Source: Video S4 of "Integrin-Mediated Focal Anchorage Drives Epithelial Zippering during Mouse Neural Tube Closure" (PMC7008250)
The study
The authors examine how the spinal neural tube closes in mouse embryos. The two neural folds border an opening, the posterior neuropore, and meet at a fusion site called the zippering point. They study the surface ectoderm, the outer epithelial layer, and its adhesion to the matrix beneath.

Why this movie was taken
To follow individual surface ectoderm cells near the zippering point in a living, cultured wild-type embryo at E9.5. All cells express membrane tdTomato (unrecombined mTmG reporter), shown in grey. Confocal stacks were taken every 7 min 30 s, re-centred by hand each time, then processed to isolate the surface ectoderm. Top: cell membranes. Bottom: the same view with some cells near the zippering point outlined by hand and filled in red, green or blue for tracking; the colours are not markers. No clock, scale bar or orientation label is visible.

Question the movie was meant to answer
How do the shapes, positions and contacts of individual surface ectoderm cells near the zippering point behave over time?

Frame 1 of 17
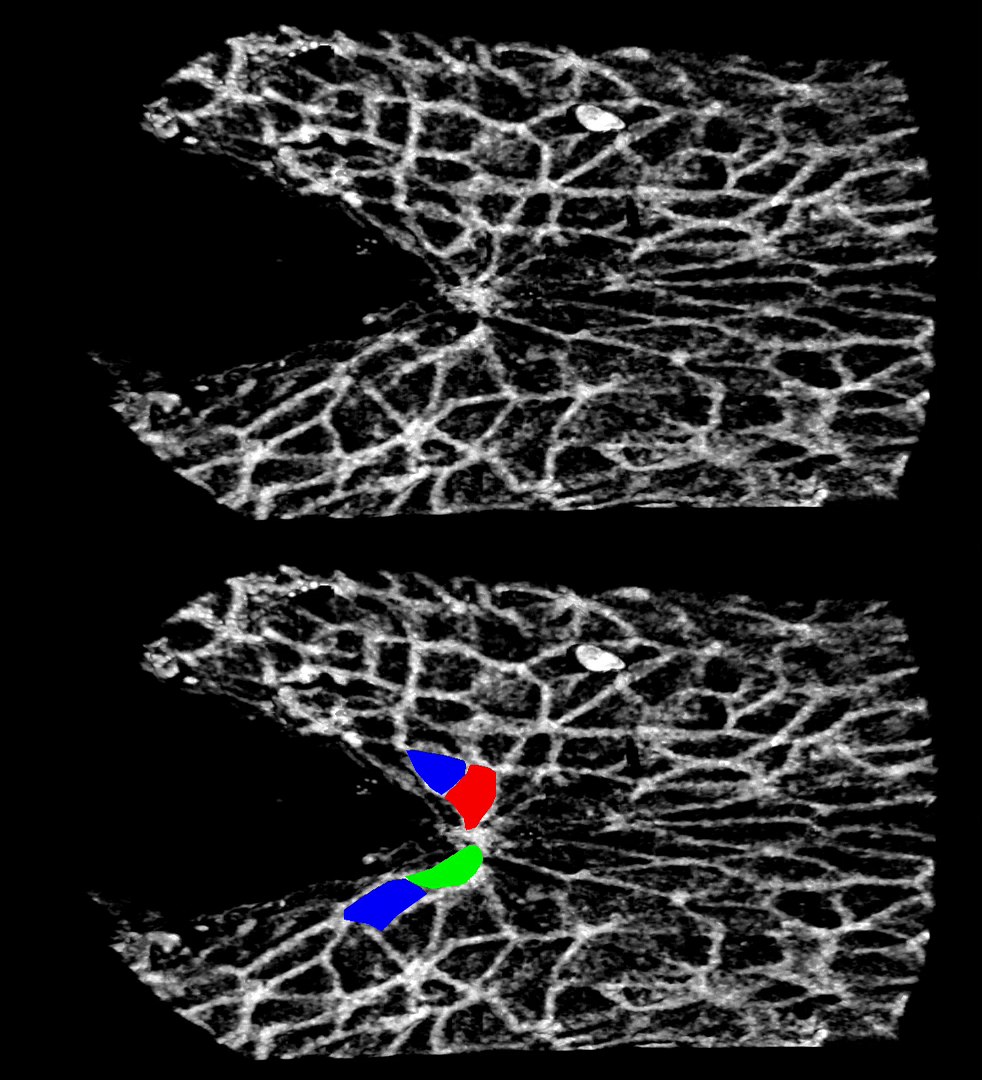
The surface ectoderm is closing over the spinal neural tube, which zips tailward in mouse as the two neural folds meet. This epithelium borders the open posterior neuropore along both folds and meets at the zippering point, at the apex of the V-shaped gap. Already joined ectoderm covers the closed tube rostral to it. In published work on this region, rim cells extend protrusions that make the first contacts across the midline, actomyosin cables linking cells along the rim pull on the zipper, and removing integrin β1 from the surface ectoderm can stall it (PMC13754217). Membrane tdTomato shows cell outlines only, so tension and adhesion must be inferred from shape.

Closure is under way: many cell borders converge on a dense membrane focus at the zippering point, like the hub of a half-rosette. Midline cells behind it are narrow and stretched rostrocaudally, whereas many cells farther out on the folds are broader and polygonal. The elongation probably reflects tissue tension or earlier rearrangement during closure.

Two cells are tracked on each fold. One leader tapers into the focus, while the leader on the opposite fold curves up to it with a blunt end and tapers instead toward its follower. The second cell follows each along the rim. The movie can test whether these cells gain contact across the midline, exchange neighbours, or stay anchored as the gap shortens.

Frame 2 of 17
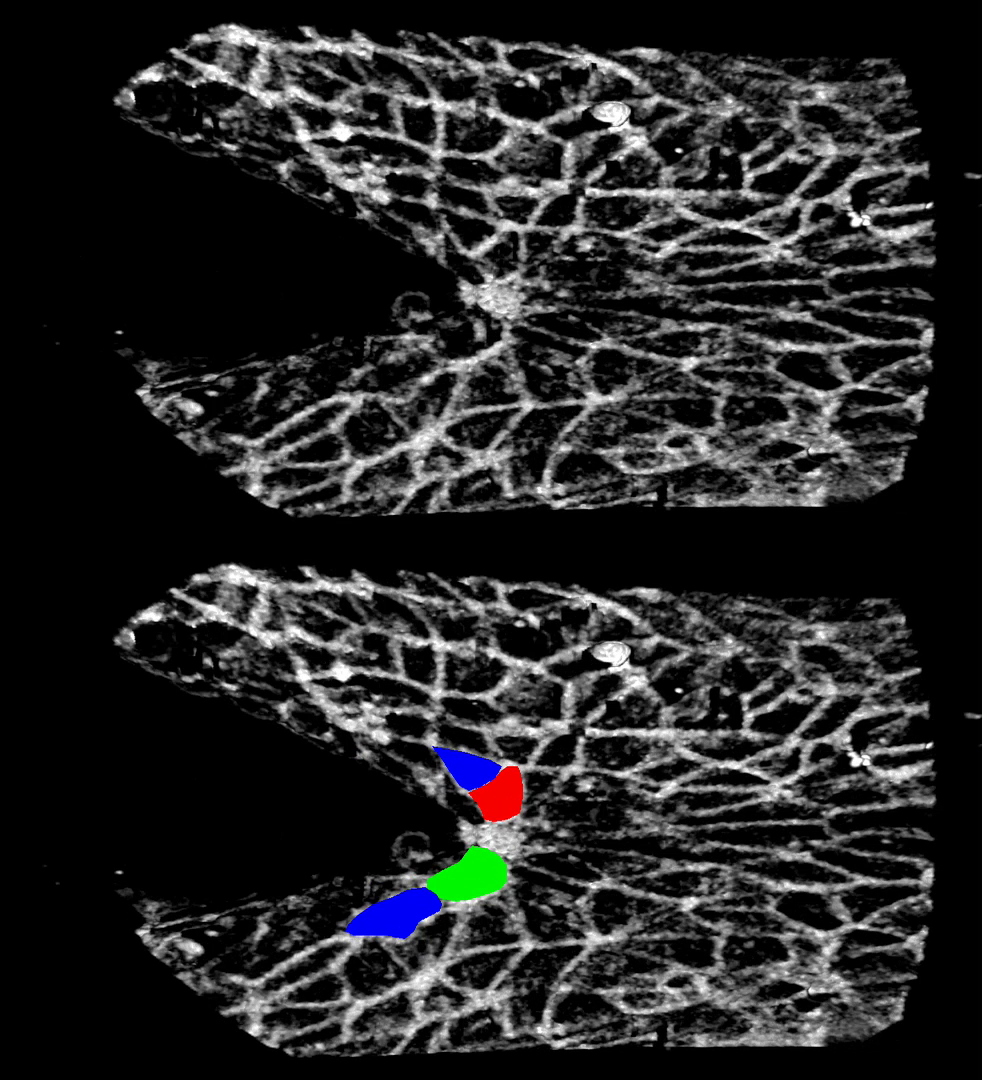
Over this probable 7.5-minute step, the leading cells stay attached at the zippering point and reshape there, with no sign of exchanging neighbours. On each fold the leader and its follower keep their shared border, and the two leaders still face each other across the membrane focus without a resolvable direct border.

The focus itself is broader and denser. One leader has lost its narrow tip and now meets the focus along a blunt edge, while the opposite leader looks wider. The focus probably gathers cell edges or overlapping protrusions from both folds, so remodelling there could reshape the leaders without moving them away. A change in tilt or in the extracted surface could also alter these outlines.

A faint rounded membrane profile now sits in the gap beside one rim. It could be a bleb or ruffle, but a detached cell fragment is equally possible. Manual re-centring means the shared shift of the tissue cannot be read as closure, and the zipper has not clearly passed either leader.

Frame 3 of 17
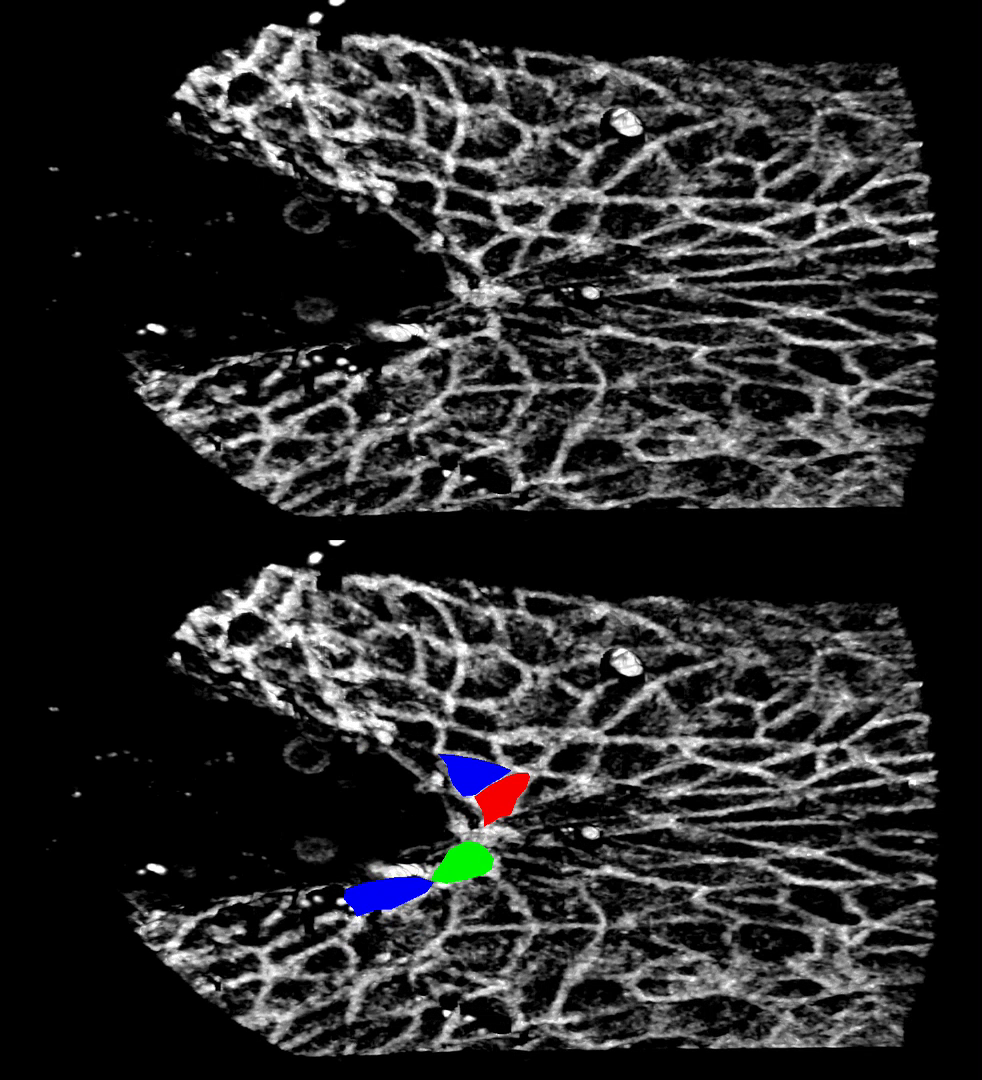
The leading cells stay anchored at the zippering point while the membrane between them compacts. The broad focus of the last frame is now a thinner, irregular band, and the facing ends of the two leaders lie slightly closer. One leader has regained a narrow tip pointing into the band, so its blunt edge was short-lived. This fits rapid remodelling of protrusions or overlapping edges at a persistent attachment, although no direct border between the leaders is resolved.

On the opposite fold, the leader looks smaller and its contact with its follower has narrowed almost to a point, as the follower lies more nearly parallel to the rim. The pair could be starting to lose their shared border, or the curved fold may have tilted; they have not clearly separated. The other leader and follower keep a broad contact.

Two rounded membrane profiles now lie free in the gap, making detached cells or fragments likelier than a rim bleb for the earlier one.

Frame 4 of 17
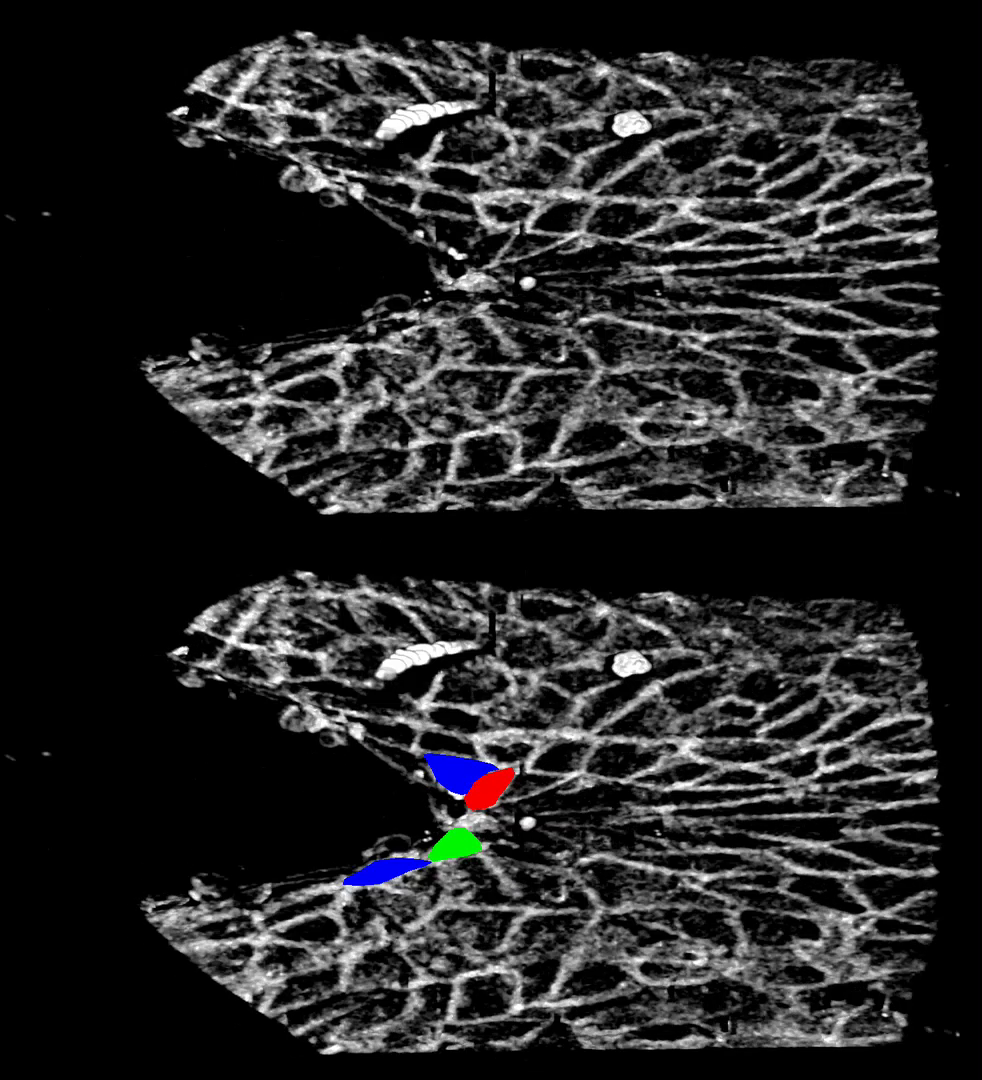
The leading cells remain held at the zippering point while their outlines keep changing, so contact there looks persistent but dynamic. The leader that had regained a pointed tip is blunt again and keeps a broad border with its follower, supporting short-lived remodelling of its front rather than steady advance. The facing ends have not clearly come closer, and dense membrane still separates them.

On the opposite fold, the leader is flatter and its follower has become a slender spindle along the rim. They still meet at a point, so the possible separation raised last time has not happened. Rim tension could stretch the follower, and thin, straighter membrane lines along both rims fit that idea, but fold tilt or a different extracted surface could also narrow these cells.

Beside the focus, a membrane strand now outlines a small dark space near the first fold, possibly a protrusion bridging the gap. Rounded profiles now sit against both rims, though they cannot be matched to the earlier free ones.

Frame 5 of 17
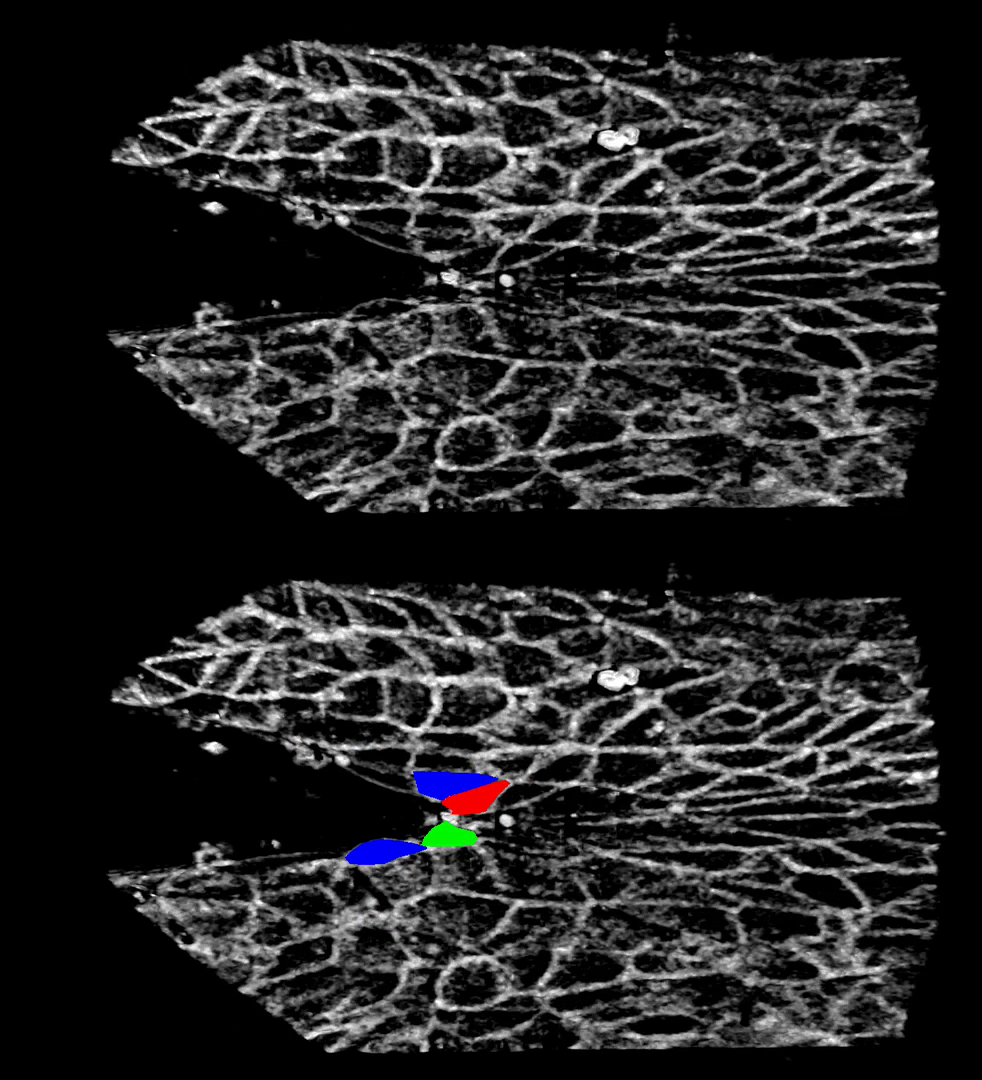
The two folds have drawn closer over this interval. The gap is roughly 35 to 45% narrower along most of its length near the zippering point, and the leaders' facing ends are about half as far apart, separated by only a small, compact membrane patch. Closure could produce this, perhaps helped by pulling along the rims, which look smoother. Some narrowing may reflect changed tilt or surface extraction, but the already closed ectoderm narrows far less, so a uniform tilt alone is an unlikely explanation.

The leader on the first fold has stretched caudally, lengthening its border with its follower, while the opposite leader has flattened toward its rim without becoming longer. Both still hold the zippering point, and the opposite follower keeps its point contact, so the leaders are changing shape without swapping neighbours. The first-fold follower's free edge now lies almost at the apex of the gap. The strand and its small dark space are gone, consistent with a brief protrusion or a gap that closed.

Farther out on the second fold, a previously boxy cell now has a round outline, possibly rounding for mitosis, though membrane label alone cannot confirm it.

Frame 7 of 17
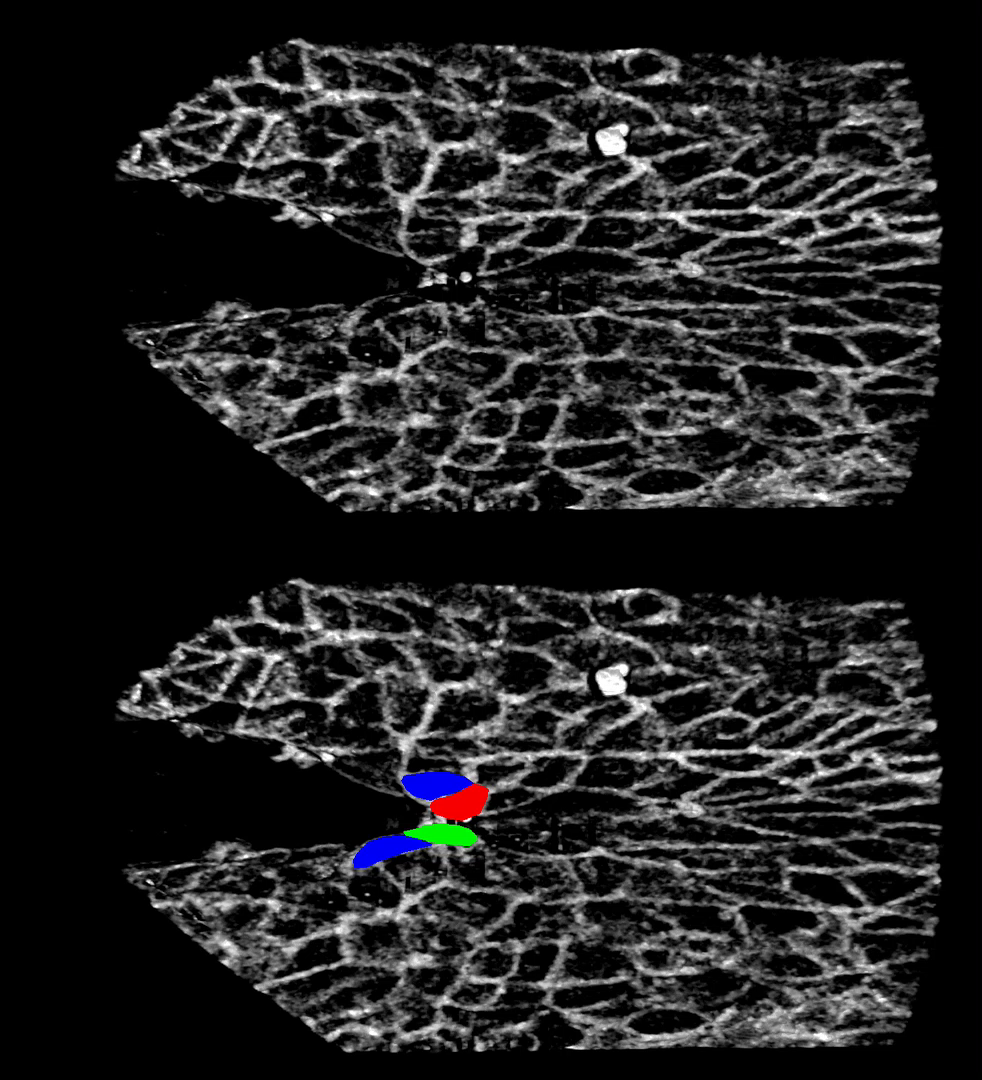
The leading cells hold the zippering point by reshaping in place, and the contacts between neighbours prove elastic rather than failing. On the second fold, the leader flattens and extends caudally along the rim, so its near-point contact with its follower becomes a longer, slanted border. The separation considered earlier therefore looks reversible. On the first fold, the leader shortens from an oblique wedge to a compact form, while its follower rounds its caudal end and keeps a broad border with it.

All four cells keep their order. The leaders' facing edges come closer, to about half their earlier spacing, with dense membrane still between them and no resolvable direct border. Continued turnover of protrusions at a stable adhesion could explain this, though tilt may contribute to the flattening. The gap narrows modestly, by about 15% near its apex, with little zipper advance relative to the surrounding cells.

Farther out on the second fold, the rounded cell divides. It is still one round outline midway through the interval, and by the end a new border running rostrocaudally splits that outline into two smaller cells lying side by side across the mediolateral axis. The ectoderm therefore keeps proliferating close to the zipper while its outlines stay joined to their neighbours.

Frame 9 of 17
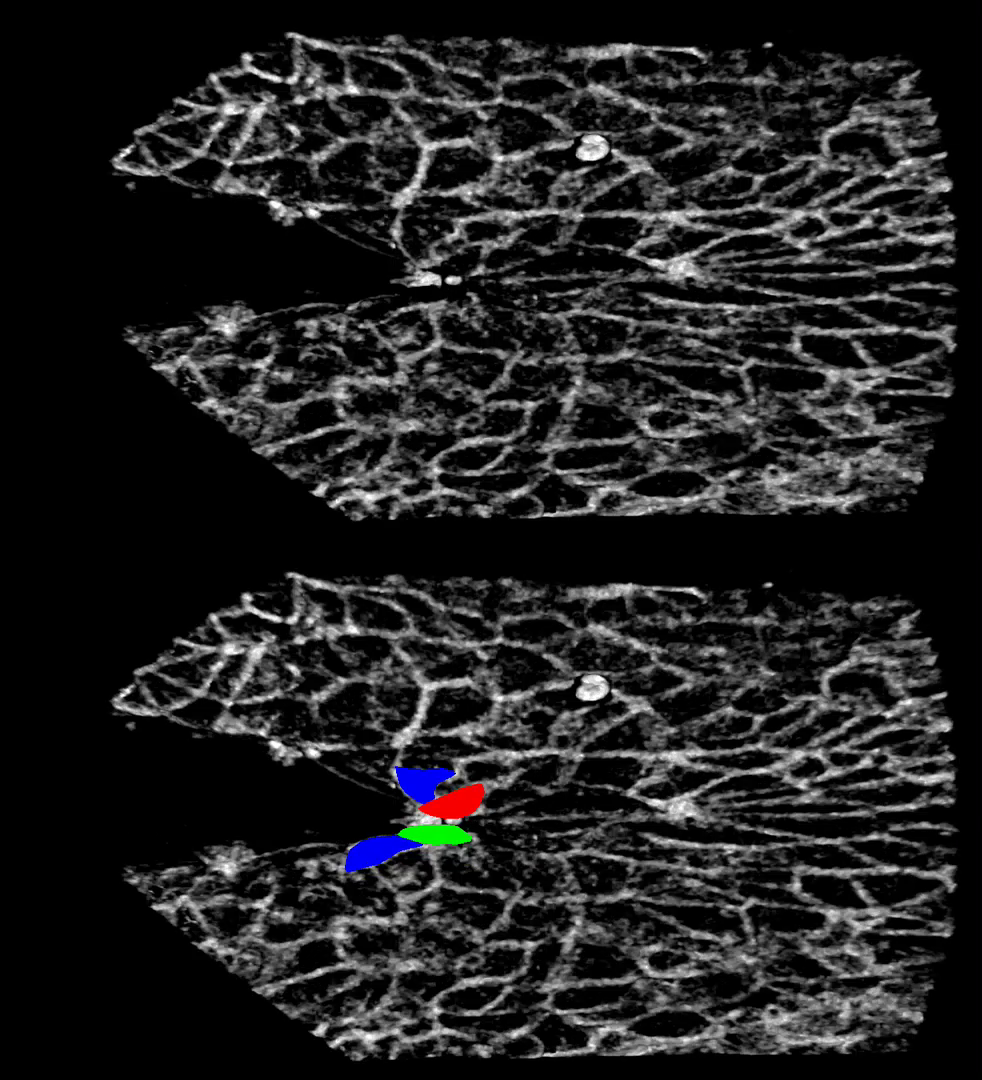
The zipper begins to move tailward, and the first-fold follower narrows into the zippering point while the leaders keep their hold there. Over about 15 minutes the apex of the gap shifts caudally, relative to landmarks on both folds and in the closed midline, by roughly a quarter of a leader's length. Because this is measured against neighbouring cells, re-centring cannot produce it.

The follower changes from a flat oval to a dome and then a wedge pointing at the membrane focus. Its border with its leader shrinks to about half, ending as a near-point contact beside a notch, as that leader regains a narrow caudal tip. Both cells therefore converge on the focus, probably bringing the follower into the shared attachment. This could begin a neighbour rearrangement, but they have not clearly separated, and the other fold's contact recovered from a similar narrowing.

On the second fold, leader and follower barely change shape and keep their slanted border. The leaders remain separated by dense membrane, and the gap hardly narrows farther out.

Rostrally, in already closed ectoderm, slender midline cells converge on a second membrane focus, now more conspicuous. It may be a rosette-like junction left by earlier zippering, though its origin is not visible here.

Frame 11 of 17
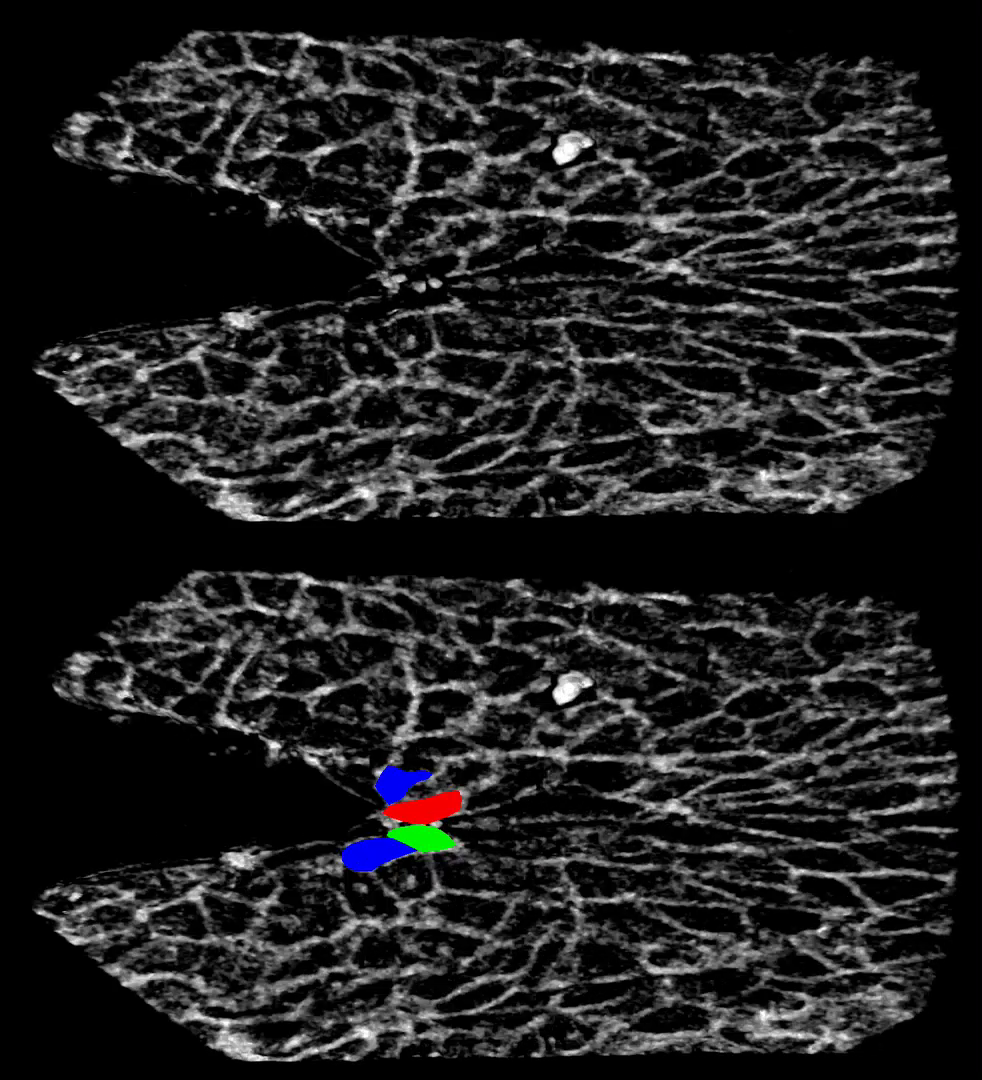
The zipper advances further tailward, and the first-fold leader stretches to keep up with it. Relative to neighbouring cells on both folds and the closed midline, the apex moves caudally by about a quarter to a third of a leader's length. The first-fold leader lengthens caudally beneath its follower, mostly in the second half of the interval, so its tip stays at the apex. Its follower still tapers to a near-point contact there, so the possible neighbour exchange remains unfinished. On the second fold, the leader deepens slightly and its follower becomes plumper, yet they retain their slanted border, and the apex has moved back alongside the follower's rostral end.

Between the leaders, the compact focus has resolved into a row of membrane-rich spots along the midline; its rostral spot already stood apart. Between these spots the leaders' traced edges almost abut for nearly half a cell length, so they may be making a direct midline contact, although no single clear border can be seen. The spots could be discrete adhesions, clustered protrusions or trapped debris.

The gap keeps a similar width at a comparable distance from the apex, which fits a V-shaped opening being shortened from its tip rather than an immobile zipper.

The rostral focus is a little dimmer but stands out from its surroundings about as well as before. On the first fold, a compact, membrane-rich body changes from rounded to lobed again, perhaps a dying or motile cell.

